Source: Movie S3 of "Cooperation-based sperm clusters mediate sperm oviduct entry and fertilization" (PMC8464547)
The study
The authors examine how mouse sperm behave in the female reproductive tract after mating, using tissue clearing with 3D imaging and live video of recovered sperm. They compare wild-type males with males lacking the gene Tex101.

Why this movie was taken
It records how wild-type sperm beat their tails, as the reference for a companion movie of Tex101-null sperm. Sperm were released from the uterus 1.5 h after mating with a normal C57 female, placed in viscoelastic medium, and filmed for frame-by-frame analysis. Single grey-scale transmitted-light view, apparently without fluorescent markers; heads and tails appear dark on grey. Bending is described relative to the hooked head, as pro-hook or anti-hook. No scale bar or clock is visible in the frames supplied; frame interval and playback speed are not given.

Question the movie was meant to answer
How do the tails of these sperm bend as they swim, in which directions relative to the head's hook, and how far?

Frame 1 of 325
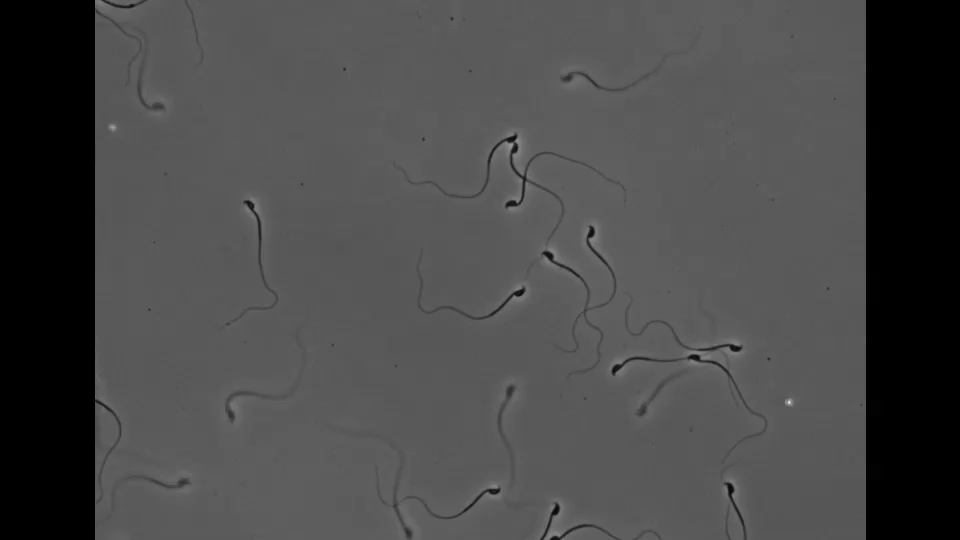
Each cell here is a mouse sperm built for propulsion, with a hooked head, a stout midpiece wrapped in mitochondria and a long, tapering principal piece. Within the tail, dynein motors slide axonemal microtubules, and structural restraints turn that sliding into bends. Dyneins on opposite sides of the axoneme dominate alternately, bending the tail toward the hook (pro-hook) or away from it (anti-hook), and the bends travel tipward to push the cell forward. From other work, calcium and bicarbonate signalling adjust this beat, and Tex101-null sperm fail mainly at the uterotubal junction, linked to loss of mature ADAM3 from the sperm surface. The movie tests how wild-type tails bend 1.5 h after mating, in a viscous load closer to tract fluid than plain medium.

The sperm are mostly separate, their tails crossing in places without obvious head-to-head clumping. Many tails hold two or more opposing curves, as expected of a travelling wave, while some midpieces are nearly straight and others bend sharply just behind the head. The cells are therefore probably at different beat phases, but one frame cannot show beating, progress or the full bending range. Hooks are clear on several in-focus heads, so bend direction can be scored there; blurred cells lie at other depths.

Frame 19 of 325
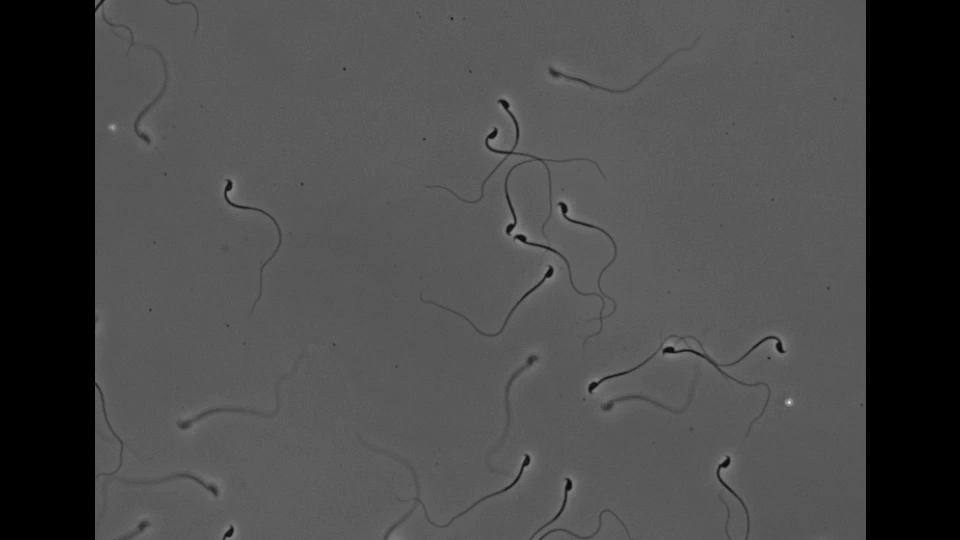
These sperm are motile and progressive: most heads have advanced by roughly a fifth of a body length in several directions while loose particles stay put, so this is swimming rather than flow. Each flagellum alternates its bend behind the head. In the cell near the lower-right crossing group, for example, the midpiece arches one way, curls sharply the other way, straightens, then repeats after about nine frames; an isolated sperm takes about twelve. About one file frame in three repeats the one before, so such timings are good only to a frame or two.

The reversals fit opposing dynein sets taking turns, with the thick midpiece making broad arcs and the thin distal tail following. Heads yaw with each stroke, probably counterbalancing the tail's torque. Hooks read clearly on in-focus heads and nearly all lie to the left of the swimming direction, so these flat heads probably rest on the same face. Their paths already bend to that side, anticlockwise, which suggests a beat that is not symmetrical on average. Steady advance suggests a progressive beat rather than the whiplash of hyperactivation. The two sperm whose heads nearly touched have separated, which supports independent swimming. One out-of-focus cell advanced only slightly.

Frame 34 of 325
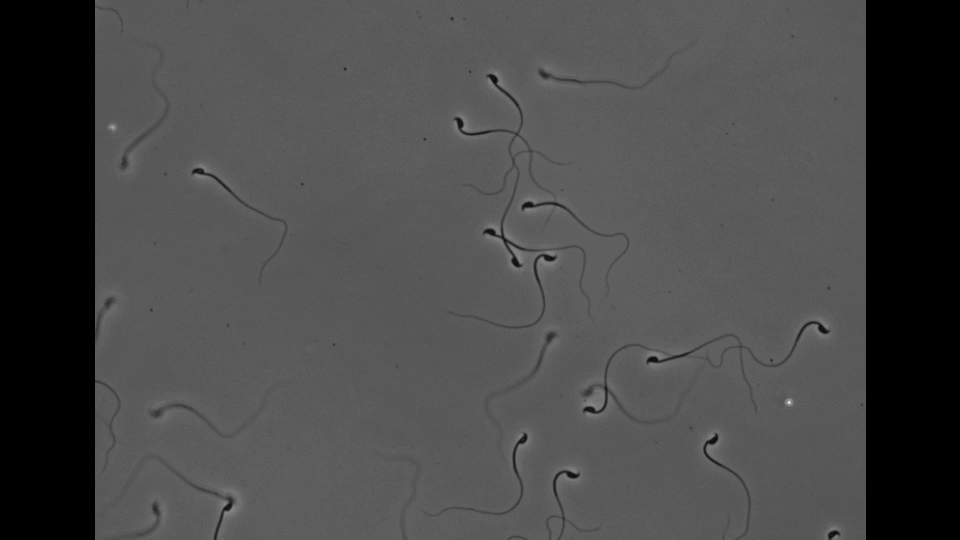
The sperm keep up a regular alternating beat, and all of them are steering. Every in-focus cell that can be followed veers anticlockwise, toward the side its hook points, by roughly 20° over these frames, while the two blurred swimmers that can be followed veer clockwise. In other work, mouse sperm that do not roll swim in circles, anticlockwise with one cheek facing the surface and clockwise with the other (PMC4354980). A lasting curve in the beat without rolling therefore probably bends these paths, and the blurred cells probably lie other cheek down. The cell at the lower crossing group shows the turn most plainly: its large arch stays bent to the hook side while the curl behind its head comes and goes, and its head swings onto a new heading with little net advance. Contact with a blurred cell may slow it.

Other midpieces curl and straighten about every 8 to 12 frames. Tight bends behind the head, strong enough to turn it almost side-on, are followed by near-straight midpieces, so they are transient; the hook lies outside them, making them anti-hook bends. Two central sperm crossed paths, heads overlapping, and swam on separately, further evidence against stable adhesion.

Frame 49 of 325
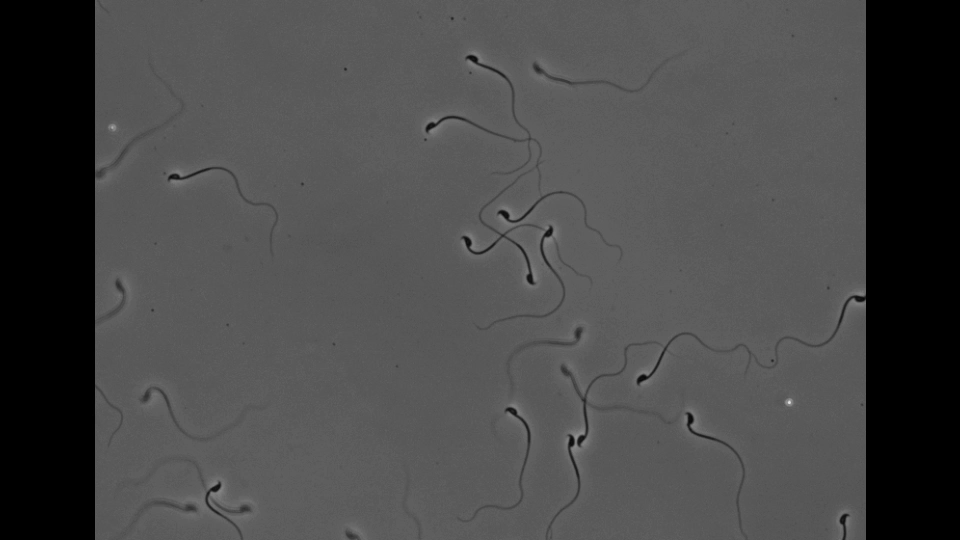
The beat is still propulsive: most in-focus sperm advanced by about a sixth of a body length, and bends travel tailward along the flagellum. In the central sperm whose head was turned side-on, the head realigned, then a bend formed behind it and moved down the midpiece while the cell swam forward. That is expected if dynein activity switches sides near the head and the bend then spreads toward the tip.

The sperm at the lower crossing group has resumed net progress. It curls at 34 and again at 43, about nine frames apart, and although its large arch has broken into smaller bends it keeps turning anticlockwise, as every other in-focus cell does. Its turn therefore probably belongs to the shared asymmetric beat rather than to drag from nearby tails. Its head overlapped that of an oncoming sperm at 46 and the two now lie side by side, too recently to call adhesion. Two upper sperm with crossing distal tails straighten at roughly the same times; coupling is possible, but two cycles could match by chance. The slow, out-of-focus sperm gains only about a third of its neighbours' distance, though its midpiece still flexes, about every 13 frames.

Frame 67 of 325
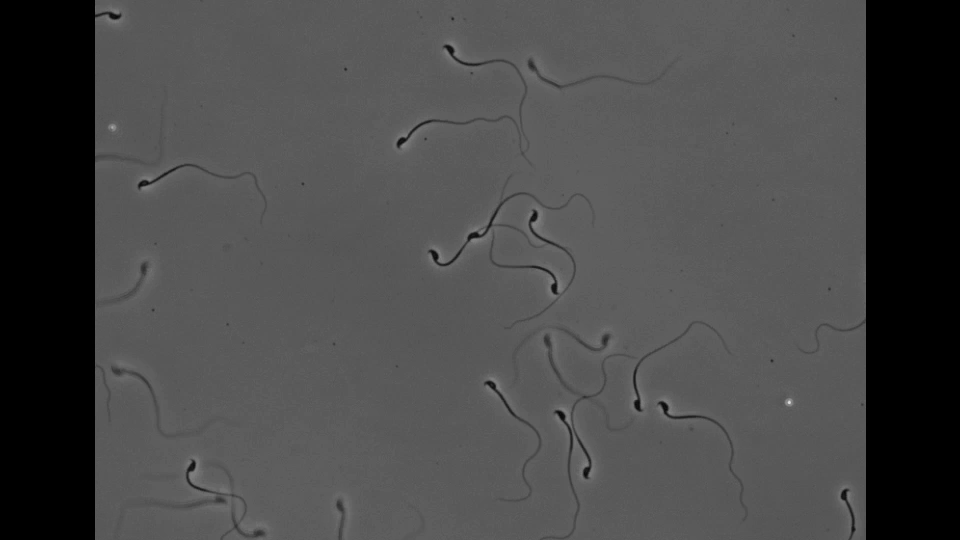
The closest encounter so far ended without adhesion: the sperm at the lower crossing group and the oncoming cell overlapped heads for a few frames, slid past, and each kept beating and advancing. The oncoming cell kept its anticlockwise turn through the contact, so the meeting did not visibly redirect it.

The beat itself is steady. Several in-focus midpieces curl behind the head, straighten and curl again about every nine frames, each cell still gaining about a fifth of a body length. The two upper sperm curl out of step, one turned sharply while the other is nearly straight, which weakens the coupling I suggested.

The sperm just right of the crossing group swings from an oblique heading to a steeper one while its distal tail keeps a broad arch. That turn has the same sense as in all other in-focus cells, so modest, lasting, probably dynein-driven asymmetry steers them without stopping progress. The slow, blurred sperm does flex weakly behind its head, so it is alive but poorly propulsive. The sharp curls behind the head keep the hook on their outer side and are deeper than the reverse bows, so proximal anti-hook bends reach further so far.

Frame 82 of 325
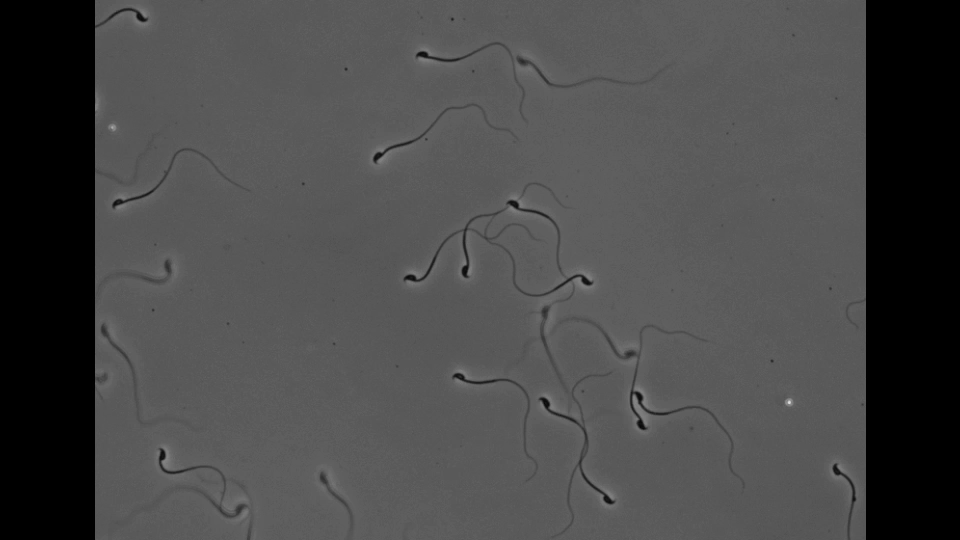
One lower crossing sperm now shows a full proximal switch. Its midpiece curls into a tight C that turns the head aside by frame 72 and straightens by 77. It arches the opposite way by 79, and by 82 that arch lies farther down the midpiece while the first bend returns behind the head. Alternating dynein sets probably launch these bends near the head, and their tailward travel supplies thrust. The C is sharper than the reverse arch, and in such curls the hook lies on the outer side, so the deeper proximal bend is anti-hook.

The two upper sperm have each advanced and pulled their distal tails apart, further evidence against lasting attachment. To the lower right, two heads meet at frame 79, and one now overlies the other's midpiece; this crossing is unresolved. The slow, blurred sperm swings its head visibly but gains only about a third of its neighbours' distance, so its bending yields little thrust.

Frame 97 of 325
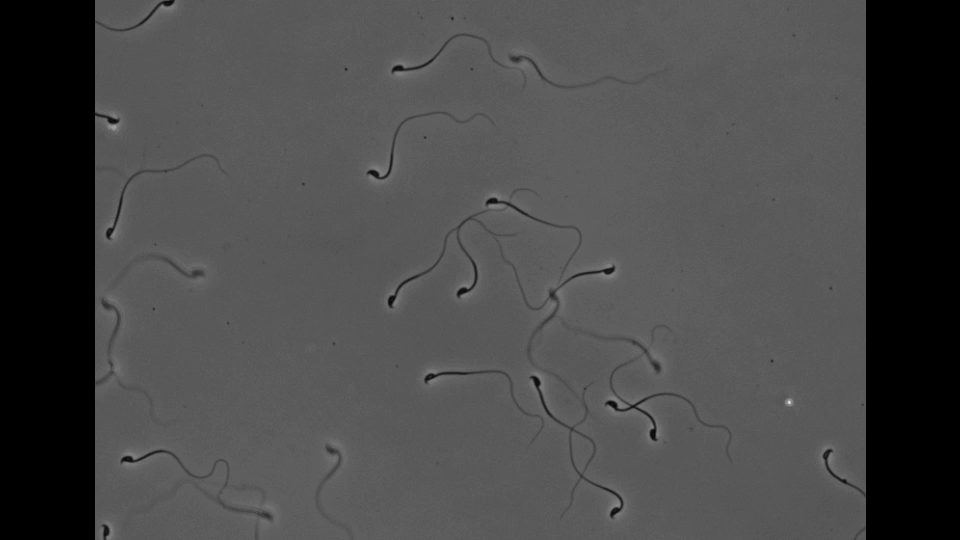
Alternating proximal bends are still launched and sent tailward, and the right-hand sperm of the central crossing group shows the switch clearly. Its midpiece curls one way until frame 86, is almost straight at 87, and arches the opposite way at 89 to 92. By 94 to 95 the first curl has returned, and by 97 the midpiece is straightening again. The cycle takes about ten frames. The curl is the deeper of the two, so the opposing dynein sets probably take unequal turns.

The middle sperm of that group is uneven in the same way: its deep curl at frames 86 to 87 gives way to a shallow reverse bow at 91 to 92, then returns by 97. Its hook lies on the outer side of the deep curl, so the larger bend is anti-hook. In other work, calcium from internal stores favours anti-hook bending, and entry through CatSper favours pro-hook bending (PMC3854790).

The unresolved lower-right encounter now looks like passing: the heads have moved apart while the midpieces still cross. Both cells keep beating, so firm head adhesion is unlikely.

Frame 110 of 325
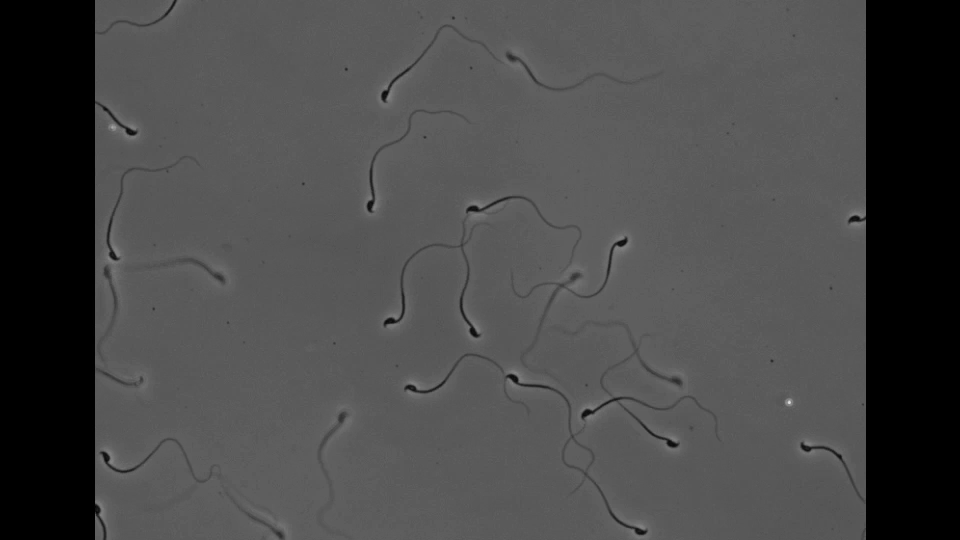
The alternating beat continues, and the left and middle sperm of the central group show it half a cycle apart. The middle cell is curled at frame 97, arches the opposite way by 101 and curls again at 106. Its neighbour is nearly straight when the first is curled, then curls at 101 to 103 and again by 110. Each cycle takes about nine frames, so the two axonemes probably run similar rhythms, but contact where their tails cross need not set their timing. At matching phases, each head has gained only about a tenth to an eighth of a body length per beat, because much of the head's excursion is side-to-side yaw.

Hooks again face outward in the deepest curls, so these larger bends are anti-hook.

The uppermost left-facing sperm veers off while one arch sharpens midway along its tail. Its turn is anticlockwise, toward its hook side, like that of nearly every in-focus cell, so it is following the common asymmetric beat rather than making a separate manoeuvre. The lower-right heads have separated further, consistent with passing.

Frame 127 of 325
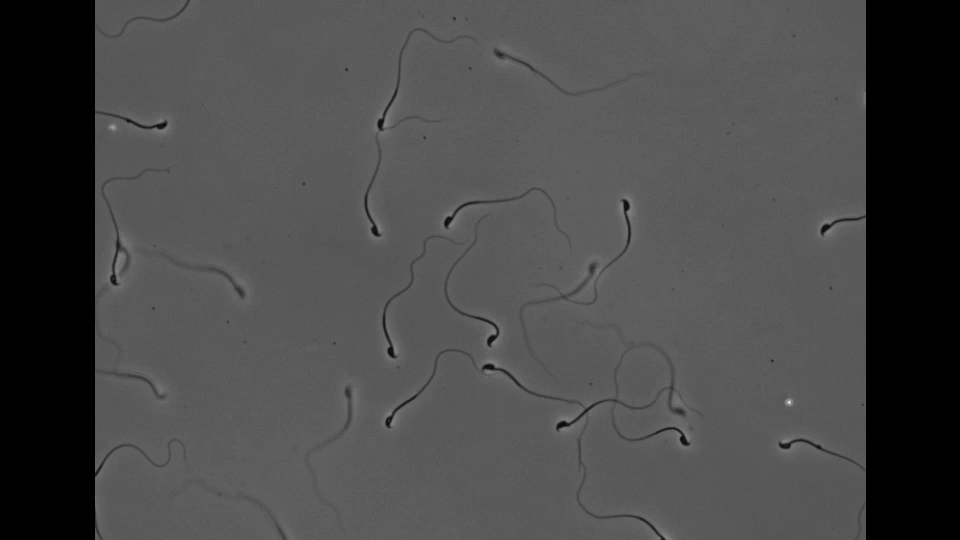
The beat stays regular, and the left cell of the central group now gives a better reading of its asymmetry. Its midpiece curls sharply behind the head at frame 110 and again at 119 to 121, with a shallower opposite bow at 116 and from 124 to 127. Its hook appears to lie outside the sharp curl and inside the shallow bow, so anti-hook bending again looks larger, at least in this cell. One dynein set probably slides the microtubules further before switching.

The middle cell still curls in roughly the opposite phase, at 116 and 124 to 127, consistent with similar but independently timed beats. Its proximal tail keeps a broad arch while its heading swings away from its neighbour, so a lasting bend is probably steering it.

The upper of the two upper sperm has caught its leader's distal tail, and its head now overlies it. Both still advance, so this is contact or overlap at another depth, with no sign yet of attachment.

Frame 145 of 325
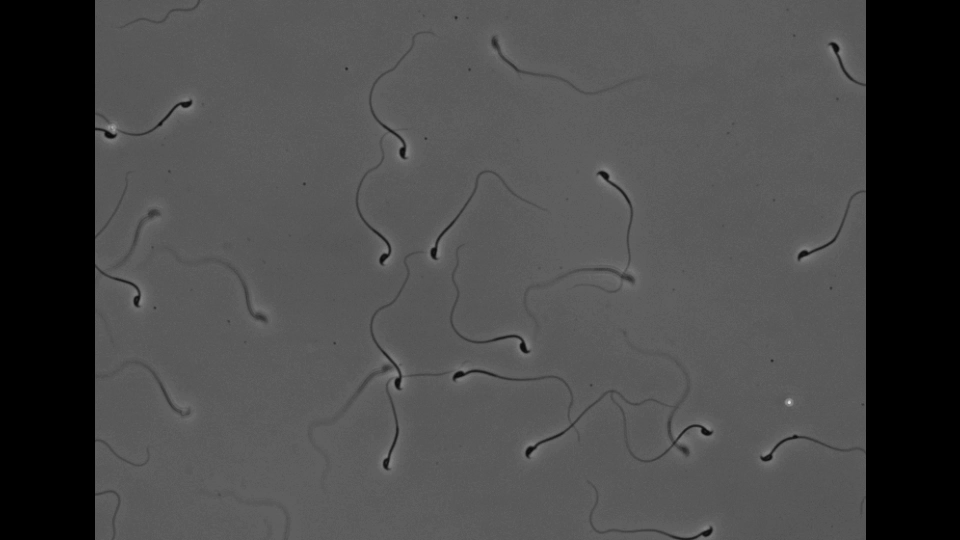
The sperm's beat holds its rhythm while individual cells vary how far they bend. The middle cell of the central group curls behind the head at frames 127, 136 and 145 and straightens between, again a nine-frame cycle. Its lasting tail arch and continuing turn away from its neighbour support asymmetric steering. Its hook again appears to face outward in the curl, so an anti-hook bias still fits.

The left cell complicates that reading: it curls sharply at 130 but less at 139, then bows broadly the opposite way by 145. Reach therefore changes from beat to beat, and its earlier asymmetry need not be fixed. Altered dynein switching is possible, but so is contact, as its head now overlies the tail of the cell ahead.

The trailing upper sperm's head has crossed its leader's distal tail while both kept advancing, so that overlap was not attachment. Several cells swim in file, probably from shared headings, though viscoelastic coupling could contribute.

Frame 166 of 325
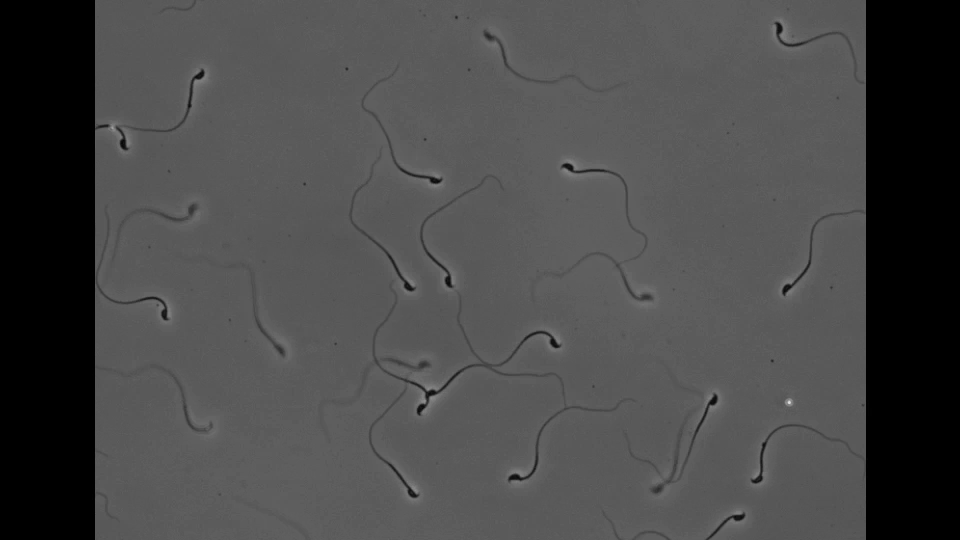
Each axoneme still seems to keep its own time. The left and middle cells of the central group, earlier half a cycle apart, now curl almost together at frames 155 and 166. This drift is easier to explain by slightly different beat rates than by fixed coupling, though a late pull into step cannot be excluded. The middle cell shows both directions: it curls at 145 to 149, bows the opposite way by 159, and curls deeply again at 166 as that opposite bend moves tailward. Its hook lies outside the curl, so the deeper bend is anti-hook.

In the lower-right crossing pair, the in-focus cell turns from rightward to steeply upward, gaining about a fifth of a body length where most sperm gain more, while its mid-tail arch tightens into a hairpin. Its turn is the sharpest in view, but all seventeen in-focus cells that can be followed also turn anticlockwise. Persistent dynein asymmetry, shared by the whole population and strongest here, probably steers it; a neighbour's drag is not needed.

The left-swimming central sperm now meets the left cell just behind its head, too recently to call attachment.

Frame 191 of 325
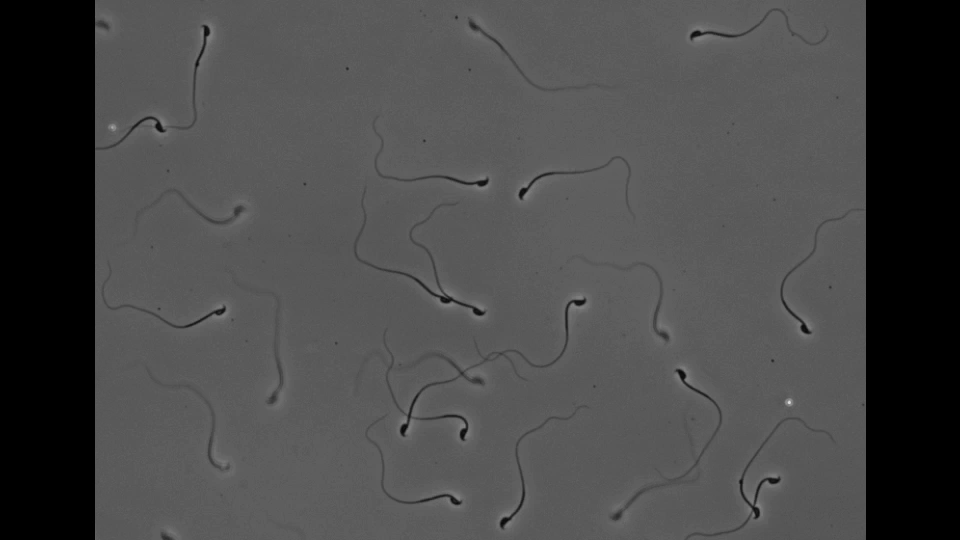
The curling rhythm persists, and two cells now keep step. The left and middle cells of the central group both curl behind the head at frames 166, 174, 183 to 184 and 191 to 193, and straighten or bow weakly the other way between, a cycle of about nine frames. Three more beats in phase make the steady drift I proposed less convincing. Near-equal rates after a phase slip, or weak hydrodynamic coupling, would both fit. In the middle cell the anti-hook curl stays deeper than the pro-hook bow.

The left-swimming central sperm has slid past the left cell, so that meeting was not attachment. At the lower right, the hairpin cell's arch has opened into a broad curve and its head has swung up and leftward with renewed progress. It still turns anticlockwise, only more slowly, so its asymmetry eases rather than disappears. Every in-focus sperm that can be followed turns the same way. Among the upper cells, one head now overlies another's midpiece, too recently to call adhesion.

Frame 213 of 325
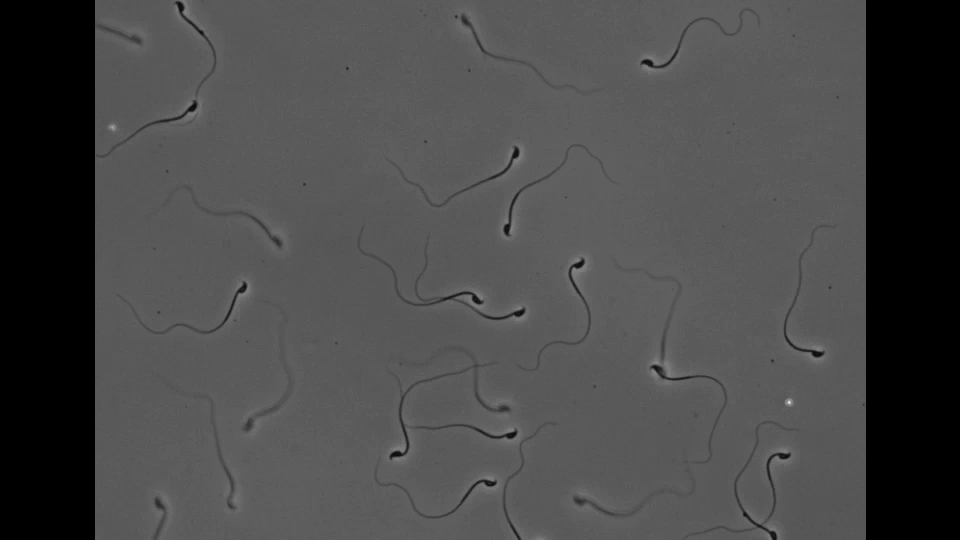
The axonemes are setting their own rhythms again, which weakens the coupling I suggested. The left and middle cells of the central group both start curled behind the head. The middle cell then straightens by frame 198, curls again at 202 to 206, straightens at 209 and recurls by 213, about ten frames per beat. The left cell bows the opposite way at 206 and makes no equally deep curl, so their run in step was probably chance or, at most, weak hydrodynamic interaction. The middle cell's hook again lies outside its curl, so its larger bend is anti-hook.

The trailing sperm whose head overlay its leader's midpiece curls at 198 and 206 while the leader stays much straighter. Its head has since come clear of that midpiece, so it was not firmly attached. The former hairpin cell has turned leftward with less progress than its neighbours while its arch tightened, continuing the same anticlockwise turn. A blurred sperm's head now overlaps its head. That blurred cell swims clockwise with its hook on the opposite side, so it probably lies at another depth with its other cheek down.

